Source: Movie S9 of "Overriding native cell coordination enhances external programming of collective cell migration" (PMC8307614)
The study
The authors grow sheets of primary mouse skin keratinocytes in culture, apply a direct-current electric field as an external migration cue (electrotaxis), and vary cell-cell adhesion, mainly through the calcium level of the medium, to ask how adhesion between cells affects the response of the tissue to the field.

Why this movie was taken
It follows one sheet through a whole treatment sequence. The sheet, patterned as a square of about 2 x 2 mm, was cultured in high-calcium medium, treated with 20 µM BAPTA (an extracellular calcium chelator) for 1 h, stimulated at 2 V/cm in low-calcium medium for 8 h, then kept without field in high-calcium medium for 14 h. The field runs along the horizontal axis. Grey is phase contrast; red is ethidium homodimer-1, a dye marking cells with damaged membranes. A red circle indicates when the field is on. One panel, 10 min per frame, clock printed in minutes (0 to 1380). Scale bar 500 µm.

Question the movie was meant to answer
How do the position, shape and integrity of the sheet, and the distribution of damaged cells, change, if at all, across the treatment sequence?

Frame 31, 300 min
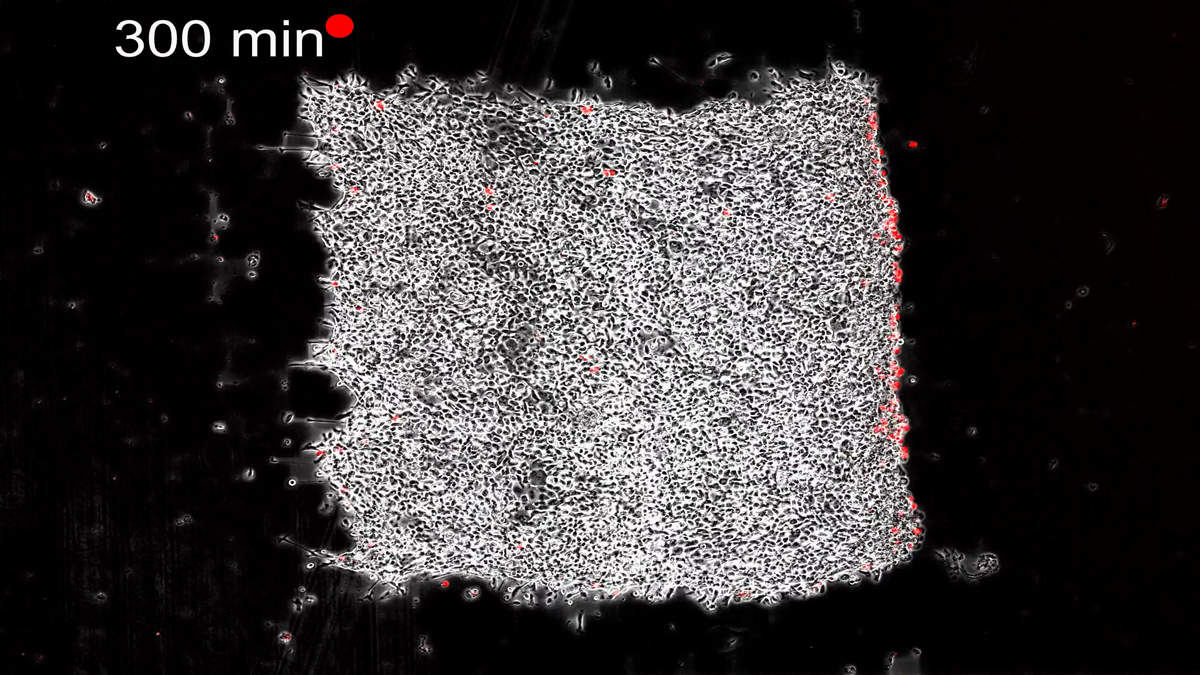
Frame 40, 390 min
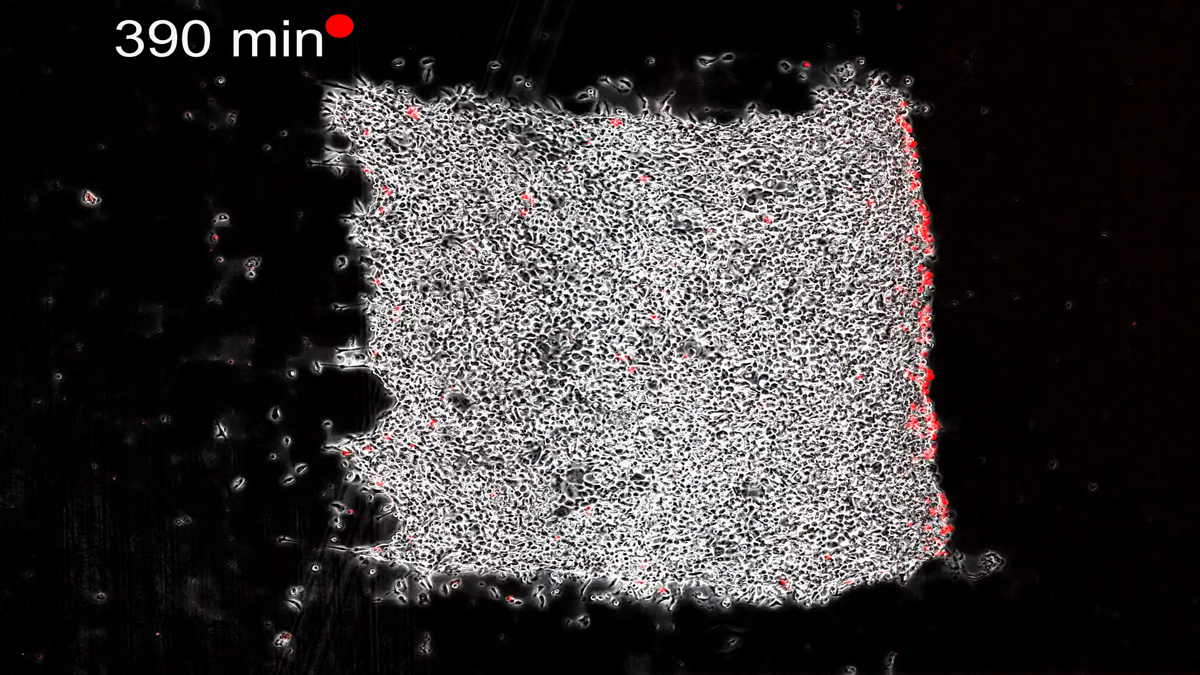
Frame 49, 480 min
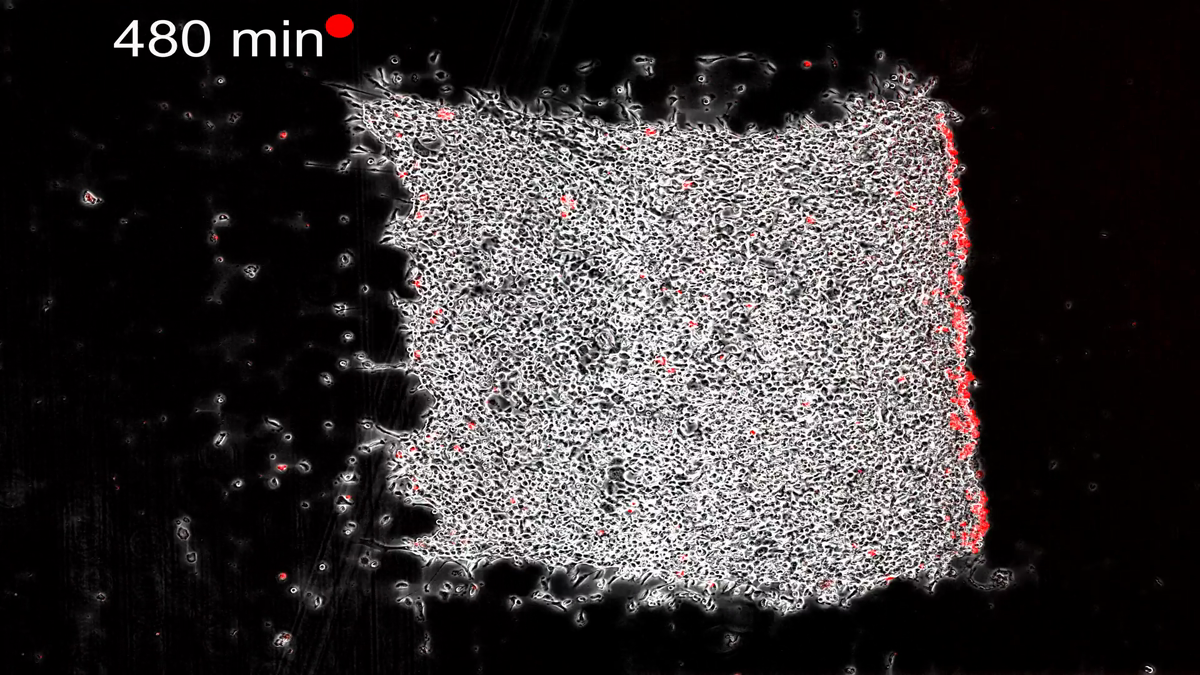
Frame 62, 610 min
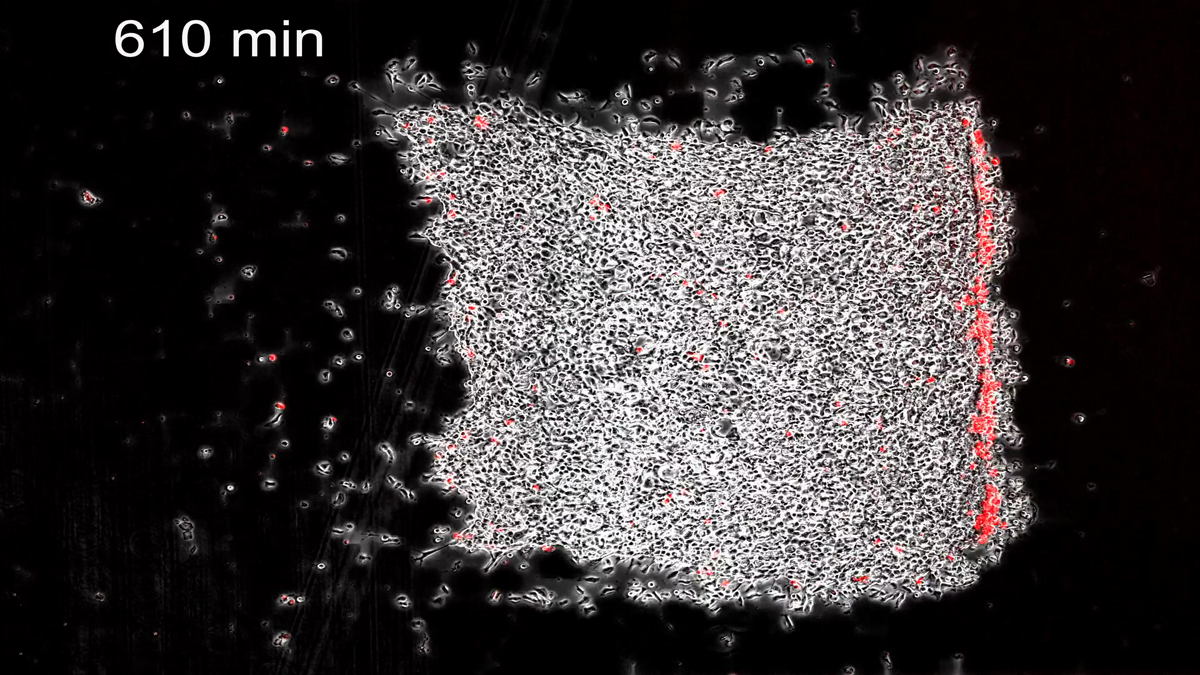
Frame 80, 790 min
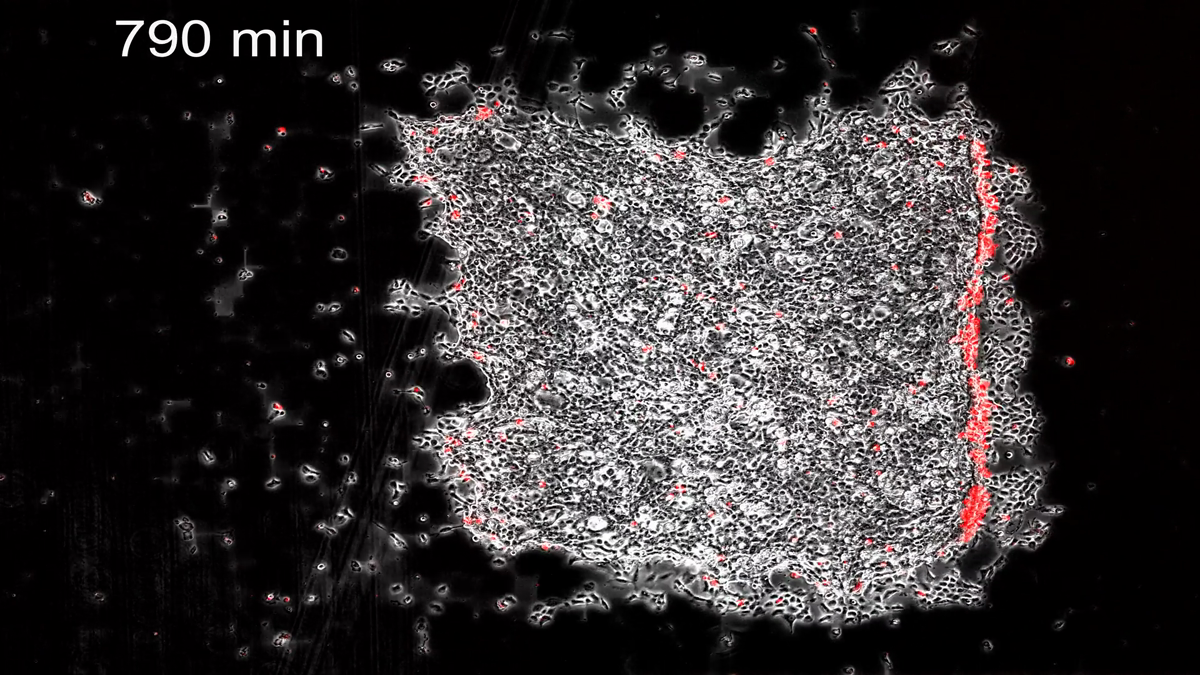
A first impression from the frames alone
Living cells appear ahead of the damaged strip and convert an edge of dead cells into a layer buried inside the tissue. Seen: a few unmarked round cells sit outside the strip late in the field. From about 550-570 min many more emerge and spread, forming a band of about 50-100 µm by 610 min, whereas the strip slips slightly backward. Their origin is not resolved in phase contrast. Inference: followers may pass under or through the dead strip once calcium returns or compression ends, or surviving edge cells may only then spread. The timing at field-off suggests that the field or crowding restrained them, although the medium changed at almost the same time.

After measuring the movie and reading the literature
Living cells overtake and bury the damaged edge
In one skin-cell sheet, after the electric field was turned off and calcium restored, cells without the damage dye appeared within about two hours outside a strip of damaged cells that had capped the front, so the strip ended up inside the tissue; how they got there was not seen.

What is untested comes first. No cell was followed across the damaged strip, and field-off and calcium return happen together, so route and cause are open. Only one sheet has both the damage dye and a field-off.

During the field the front of this keratinocyte sheet became capped by a strip of dye-positive cells. Strip and front travelled together at about 80 µm/h, with about 9 µm of unmarked material ahead of the strip. The field mark disappears between frames 55 and 56. Within 20-30 min unmarked cells begin to accumulate outside the strip. They form a band about 72 µm deep by 610 min, 116 µm by 670 min and 140 µm by 750-780 min; by 610 min it is present in 97% of 350 rows. The strip is still inside the tissue at the end. The observation is right, except that the band starts just after field-off; at frame 52 there are only scattered cells.

Where did the cells come from? Blobs outside the strip rise from 7 to 58 in an hour and to 102 in under three hours, whatever the intensity threshold. Cells are undercounted before field-off, so the fold rise is an upper bound, but it is probably too fast for division. That points to cells within or behind the strip. Close-ups of three regions show unmarked cells at small gaps between red clumps, then fanning out. Against gaps as the controlling feature, the amount of red per row does not predict advance. Passage beneath, passage between, and emergence of cells already mixed into the strip remain possible.

Did the field restrain them? The speeds speak against a simple release. The front slows from 83 to about 40 µm/h; the strip stops and slips back 38 µm with the tissue just behind it. The layer opens because the cap stops following. In S10 dim cells are ahead of the bright margin with the field on, and S8 has a thin fringe with the field on; neither carries the damage dye. Bottom and left margins expand about two hours later, so calcium alone does not explain the early timing.

The paper notes the red band and says it no longer causes retraction, but in the parts read not its burial; Fig. 5G shows a similar outer band in what looks like another sheet. Five searches found no published description; the nearest other paper opened models edge velocities after field-off in MDCK sheets. Photoconversion or optical sections, with field and calcium switched separately, would decide.

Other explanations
1. All band cells were already outside and only flattened. Against: count rise and depth of several cells. For: some round cells are missed or hidden at the edge. As sole cause 10%.
2. Unmarked cells already mixed into the strip moved out, none from behind. For: unmarked outlines among the red, strip about 17 px (53 µm) thick, though my strip measure limits its width to under about 28 px. Against: nothing decisive. As main source 30%.
3. Release from restraint by the field (a question of timing, not exclusive of the above). Against: front slows; S10 and parts of S8 show cells ahead of the bright or dark line with the field on. 15%.
4. Calcium return triggers spreading (also timing). For: same step; bottom (607 to 674 px) and left (430 to 385 px) margins also expand by frame 139. Against: those start after about frame 68, the leading edge at 57-58. Cannot be separated from the field.
5. Drift, focus, display or segmentation artefact. Against: checks. Under 3%.
6. Damaged cells lost the dye. Against: red area and strip position preserved. Under 3%.

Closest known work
Nearest opened: PMC8307614 (source): same sheet and red strip; leaves unsaid the outer band, its timing and the recoil, which is what remains as new.
PMC10925272 (opened in passages): MDCK electrotaxis models; edges spread outward in competition with the field, and top and trailing edges undershoot after field-off. Same: edge-specific relaxation at field-off. Differs: no damaged margin, nothing on cells overtaking one.
Not opened, abstracts only: PMC11186957 and PMC10896364 (control of collective electrotaxis); PMC10365154 (leader-cell polarisation in HaCaT sheets).
Five searches found no description of unmarked cells burying a field-damaged margin. Followers overtaking dead cells at wound margins is a general idea recalled, not verified, so absence from print is only as strong as five searches.

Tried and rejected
Went against the reading: red amount does not predict advance; groove behind the strip unchanged at field-off; front slows rather than speeds up; S10 dim band and S8 fringe present with the field on; red area rises again late, so damage does not simply stop.
Not used: unstimulated S10 panel, unreliable because of stripes and noise; top-margin position, which jumps by tens of px because of loose cells. Failed code in checks and the last part of 34, redone in 8, 27 and 38. S2 decoded, not analysed.

